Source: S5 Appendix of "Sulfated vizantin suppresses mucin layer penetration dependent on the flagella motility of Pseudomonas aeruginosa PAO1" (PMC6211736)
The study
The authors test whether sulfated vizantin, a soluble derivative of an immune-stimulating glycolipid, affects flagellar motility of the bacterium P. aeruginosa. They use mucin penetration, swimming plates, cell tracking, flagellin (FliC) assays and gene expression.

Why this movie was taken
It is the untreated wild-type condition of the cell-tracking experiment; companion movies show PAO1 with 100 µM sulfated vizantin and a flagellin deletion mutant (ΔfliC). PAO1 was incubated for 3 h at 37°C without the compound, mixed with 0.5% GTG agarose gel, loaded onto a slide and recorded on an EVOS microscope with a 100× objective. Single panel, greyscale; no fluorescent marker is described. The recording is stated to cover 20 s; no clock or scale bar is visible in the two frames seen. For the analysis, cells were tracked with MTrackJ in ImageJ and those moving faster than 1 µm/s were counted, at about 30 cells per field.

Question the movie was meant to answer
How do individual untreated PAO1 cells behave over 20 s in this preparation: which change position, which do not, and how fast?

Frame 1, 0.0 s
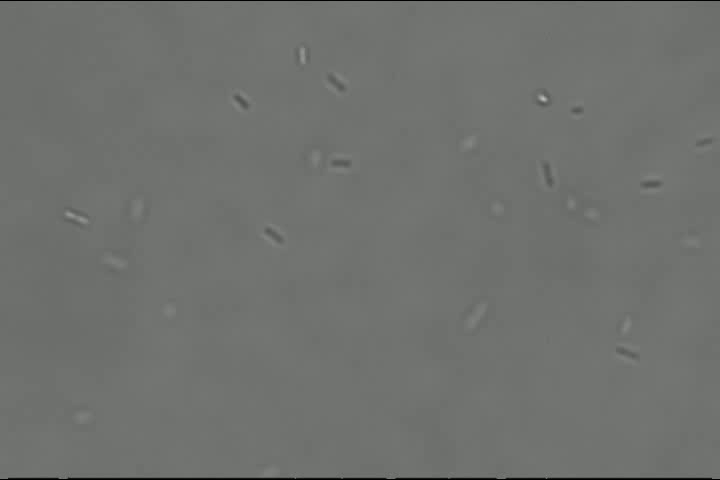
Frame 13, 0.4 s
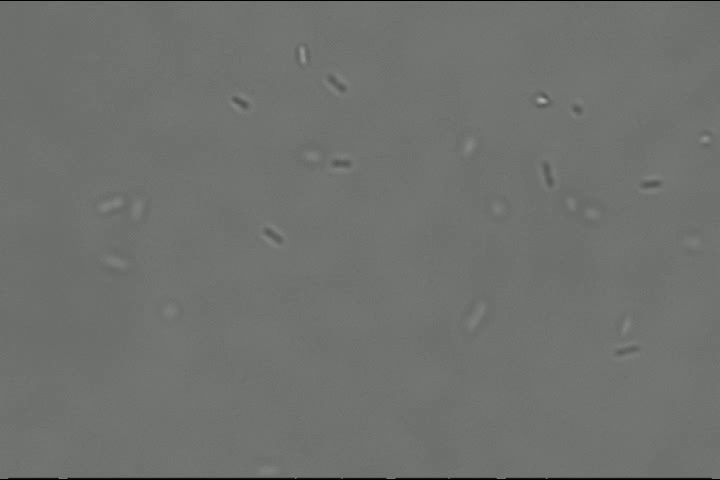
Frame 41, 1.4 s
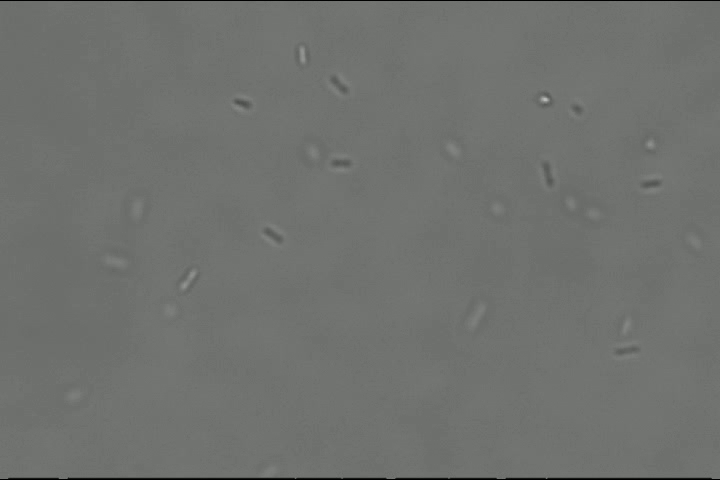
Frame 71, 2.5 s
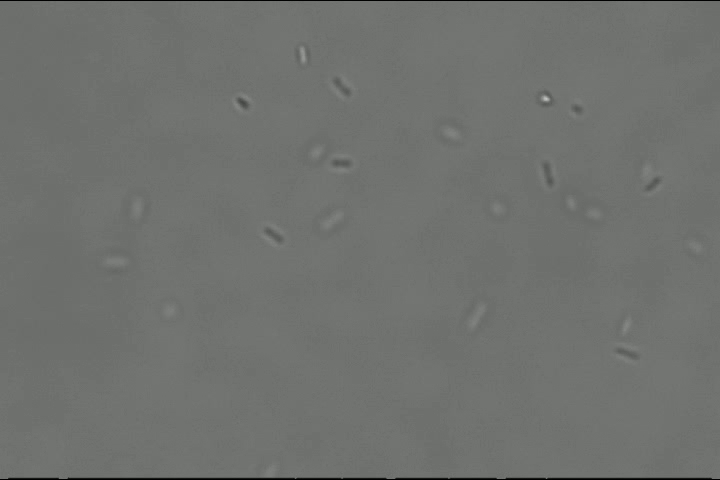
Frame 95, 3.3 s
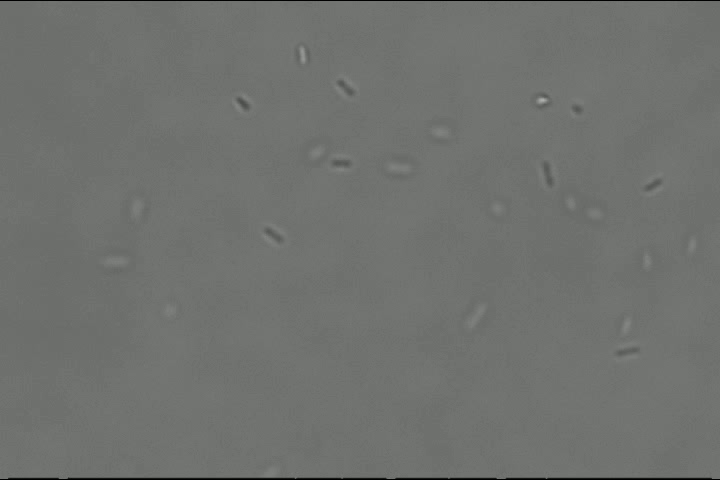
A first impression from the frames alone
A 'fixed' rod creeps slowly, then jumps and swings, twice, which resembles pilus creep-and-slingshot motion. Frames: the rod shifts gradually by roughly half a body length over the first 4-5 s, swinging its axis on the way. It then jumps about one body length with a large turn between 5.7 and 5.9 s, holds for about eight seconds, hops again near 14.2 s with a turn, and settles a little further on by 14.8 s. The notes record the jumps but not the slow creep before the first one. Established: P. aeruginosa on surfaces alternates slow type IV pilus pulls with sudden slingshot releases that reorient the cell. Inference: this cell may be a surface cell moved by pili, or by pili and flagellum together, so not every displacement here need be swimming. A full-length hop is large for a slingshot, and a swimmer stood close by at the first jump, so a flagellar burst or a gel slip remains possible.

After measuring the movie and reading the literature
One bacterium creeps, then hops twice in gel
One bacterium out of eight dark rods tracked in this movie creeps slowly for about five seconds and then makes two sudden body-length hops at the speed of nearby swimmers; what drives it was not tested, but an intermittently trapped swimmer fits better than pilus pulling.

What cannot be decided comes first: the cause. Separating pili from flagellum needs pilA, fliC and double mutants, or labelled appendages, in this gel. Only one delta-fliC field exists, and the behaviour was seen in one cell.

The movement is real. Of eight dark rods tracked in the untreated movie, one creeps and hops. For three seconds it slides along its own axis at 2.9 px/s, about 0.3 um/s if the rod is 2-2.5 um long. It moves 8.9 px in a window where the other seven move 0.08 to 2.5 px. By 5.5 s it has gone about 0.8 of a body length and swung. It then moves back against the creep in two steps, rocks in place for eight seconds, and hops forward to within about 7 px of its earlier place.

Both hops, about 100 and 160 px/s, lie within the step speeds of 18 linked swimmers in the same movie (75th percentile 134, 90th 218 px/s). A swimmer was 30-40 px away before the first hop but receding during it; none was within 108 px at the second. Collision cannot explain both.

The pilus reading fits poorly on speed. Published pulls and slingshots are separated at 0.09 um/s, with about a twentyfold difference. Here the creep alone exceeds that threshold and the hops are 35-50 times faster again. In the second hop both poles probably shift together by 17 px; in the first, if pole identity is kept, one pole stays nearly still, which would suit a pivot. So pili are disfavoured, not excluded.

The controls are limited. Fifteen of 17 delta-fliC dark rods shift 0.7 px or less, and the other two are segmentation errors. But 1 of 8 against 0 of 17 is compatible with chance. In the vizantin movie one parked rod leaves and parks again, and one long rod creeps; neither does both. Also unexplained: a rod about 400 px away turns near both hop times, so local gel slip is not fully ruled out, although six of seven rods stay still then.

The best fit is a swimmer intermittently held by gel or glass, at about 65%. The paper names trapping and attachment but plots only counts above 1 um/s. The nearest paper opened describes run, reverse and pause for this species in agar and agarose. What that leaves as possibly new is a straight, slow axial creep, in one cell.

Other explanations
(a) Type IV pilus pull and slingshot, about 12%. The deciding test (pilA against fliC in this gel) cannot be run. For: slow axial creep then a sudden turn; possible pivot in hop 1; a two-pilus model allows snap-back; delta-fliC pili not shown to be active here. Against: published pulls and slingshots are separated at 0.09 um/s, slingshots about 20 times faster than pulls; here the creep is already about 0.3 um/s and hops are 35-50 times faster still; each hop is about a body length; in hop 2 both poles shift 17.4 and 17.6 px, a translation (swapped labels, 6.3 and 39.9 px, need a near half-turn in 0.1 s and are less likely but not excluded); hop 2 follows 8 s without net creep. 
(b) Push or wake from a neighbour, about 10%, hop 1 only. For: a swimmer 30-40 px away just before. Against: it is receding as the rod moves, contact later had no effect, none within 108 px at hop 2. 
(c) Elastic gel slip or flow, about 13%. For: would give creep and snap-back; two rods drift 2-2.5 px early; rod (627,353) moves near both hops. Against: six of seven rods, including nearer ones, stay within 0.34 px at both hops. 
(d) Stage drift, focus or coding artefact: excluded for the target by the other rods and intact images.

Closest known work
Nearest: PMC13188907 (opened): P. aeruginosa run, reverse and 'pause' (body confined, low speed, repeated reorientation, then escape; one example about 30 s) in agar, run-reverse-pause also in agarose. Same: species, gel type, holding and escape. Differs: softer gels, 3D tracking. Left over as possibly new: only the smooth axial creep at about 0.3 um/s, one cell.
PMC12205082 (opened): P. putida in 0.25-0.3% agar, trapping and escape often by reversal, turn peak at 180 deg; different species.
PMC4263163 (opened): pilus pulls and slingshots in delta-fliM P. aeruginosa, pilus-dependent; similar pattern, 0.09 um/s threshold, far slower.
PMC5385500 (opened): model of slingshot from two opposed pili.
PMC6855561 (opened): flagellum-tethered cells rotate, stop or detach; stopping is independent of pili.
PMC6502825 (search abstract only): E. coli hopping and trapping.

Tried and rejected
Drift: first tested on the three stillest rods, then repeated on all seven others; target still stands out, though two rods shift 2-2.5 px. Collision for both hops: no neighbour at hop 2. Pivot test: ambiguous for hop 1, favours translation for hop 2. Apparent delta-fliC movers: segmentation errors. Claim that hops are at swimming speed: was not measured in the first draft, now measured on 18 linked swimmer tracks. A common mechanical event linking the target with rod (627,353): neither shown nor excluded, since that rod also turns at other times (8.8 and 13.4 s).

